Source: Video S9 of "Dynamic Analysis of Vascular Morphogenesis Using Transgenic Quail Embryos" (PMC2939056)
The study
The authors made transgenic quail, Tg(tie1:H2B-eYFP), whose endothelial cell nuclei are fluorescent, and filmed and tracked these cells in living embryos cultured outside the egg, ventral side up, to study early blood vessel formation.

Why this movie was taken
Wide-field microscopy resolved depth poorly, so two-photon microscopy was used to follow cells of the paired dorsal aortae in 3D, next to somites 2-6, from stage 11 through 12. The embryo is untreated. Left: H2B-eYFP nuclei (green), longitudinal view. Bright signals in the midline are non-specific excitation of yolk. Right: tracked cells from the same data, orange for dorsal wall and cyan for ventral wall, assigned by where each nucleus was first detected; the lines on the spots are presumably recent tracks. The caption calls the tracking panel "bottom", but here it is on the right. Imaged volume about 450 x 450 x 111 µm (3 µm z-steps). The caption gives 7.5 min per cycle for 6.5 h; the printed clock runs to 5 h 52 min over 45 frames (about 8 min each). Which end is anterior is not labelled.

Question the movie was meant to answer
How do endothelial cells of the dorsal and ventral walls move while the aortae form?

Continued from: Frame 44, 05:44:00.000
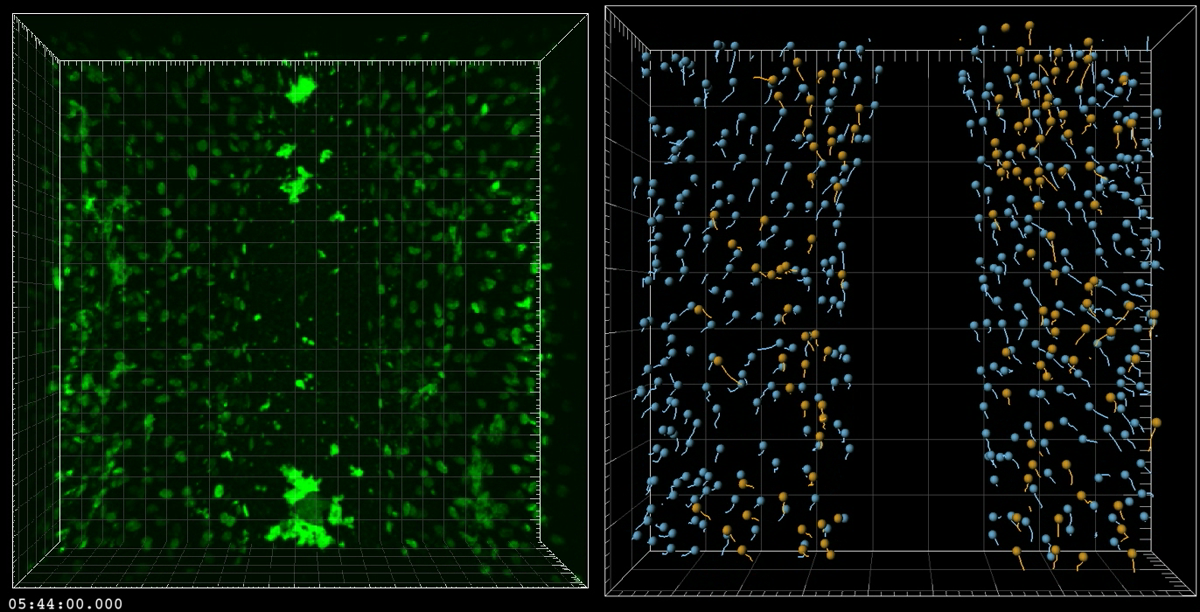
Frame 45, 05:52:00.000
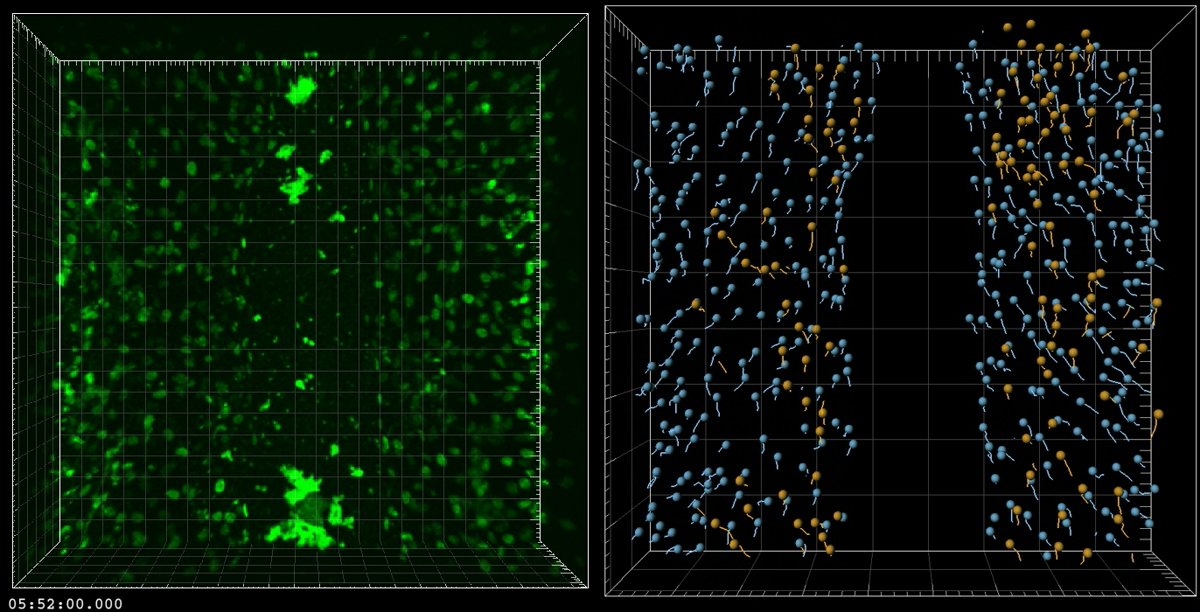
The two walls of the right-hand aorta are still moving differently as the film ends, and near the narrow end part of the dorsal wall is again gathering at its medial margin. Five dorsal-wall cells there advance about 5–10 µm in 8 minutes, the outer one furthest and partly medially, so the group narrows from roughly 19 to 14 µm. Midway along the vessel, however, several outer dorsal cells move 6–11 µm forward and laterally amid medially slanting ventral tracks, and about four in ten right-hand dorsal cells now drift outward, as on the left. Local adhesion or traction probably sets these headings, on top of tissue flow.

On the left, the dorsal shift is uneven: the outermost cell of the transverse row slips about 12–13 µm forward and laterally, while most dorsal neighbours shift only 3–7 µm. Several fast lateral tracks end in both aortae, with fate unknown.

Over the film, ventral cells mainly converge medially while dorsal cells follow more varied axial, lateral and medial paths. The midline stays clear. Wall exchange is hidden in this view, but the study's transverse view (Video S10) shows cells first detected ventrally lying among dorsal cells on the medial side late in the film.

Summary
The paired dorsal aortae grow by reshaping populations of endothelial cells that are already in place at the start (00:00). From 00:24, cells of both walls stream lengthwise toward the end where the midline gap is narrow. This is probably headward, against the blood flow, as the captions of Videos S7 and S8 report for other recordings. By 00:48 ventral-wall cells slant medially from the plexus side, and from 01:04 those reaching the medial border turn along it in files. Dorsal-wall cells move about as fast but less uniformly: medial ones mostly travel lengthwise, while others slip laterally in both aortae (left clearest at 01:20, right at 02:08). Local intercalation (03:28) and transient dorsal clusters (04:08–04:40) follow. From about 04:08, some 40–50% of left-hand dorsal cells drift outward in most intervals, still visible at 05:44. Ventral convergence nearly lapses on the left and weakens on the right (04:40–04:56), then returns (05:12).

"Borders hold" applies only to short intervals. Across the film both tracked borders shift inward: the gap narrows from roughly 190 to 120 µm at mid-length and from about 150 to 90 µm near the narrow end, yet no tracked cell enters the central midline. Tissue flow probably carries part of this, with individual motility added. Eleven of the 44 steps are about half-length for all cells in both walls and both aortae, so frames are probably unevenly spaced and shared pauses or spurts should not be read as biology.

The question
The movie answers this well for heading. Both walls' cells advance along the vessel at about 4 µm per frame. Ventral cells also converge at about 2 µm per frame, and almost none followed for two hours or more ends farther out. Dorsal cells show little net medial movement, and about 45% of long-tracked ones on the left and 20% on the right end farther out. The difference is an average: some dorsal cells also converge (03:28, 04:56).

Wall exchange cannot be seen in this longitudinal view, because depth is hidden and identity is fixed at first detection. The companion transverse view (Video S10) shows it: no cell first detected ventrally lies high in either vessel at the start, but from about 01:40 several stand on the medial wall and later among dorsal cells, in both aortae. Ventral convergence, border-following and lateral dorsal slip thus fit a circulation of cells around the vessel wall, as reported in the captions of Videos S7 and S8. Nuclei cannot separate migration from tissue deformation, and ended tracks and possible linking errors limit claims about individual cells.

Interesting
1. The tracked medial borders approach each other (compare 00:00, 03:12 and 05:52). This could be an early step toward the midline fusion known from about HH13 (PMC7717972), or tissue convergence. I am fairly sure of the narrowing and unsure of its cause. Tracking somites, notochord and matrix beside the endothelium, and altering repulsive midline cues from the notochord, would help.

2. Opposed wall movements recur in both aortae (01:20, 02:08, 05:44), and ventral cells reach the dorsal side of the medial wall. Circulation around the tube explains both; what drives it, cell migration against flow or drag by neighbouring tissues, is open. I am confident of the opposition and fairly confident of the circulation. Photoconverting cells of one wall, with endoderm and matrix labels, and stopping blood flow could test the cause.

3. Dorsal cells gather, stall and disperse (03:12 to 04:24), suggesting short-lived contacts rather than stable coupling. My confidence is low to moderate, since crowding blurs identities. Imaging VE-cadherin and membranes at shorter intervals, with mosaic adhesion disruption, would test it.

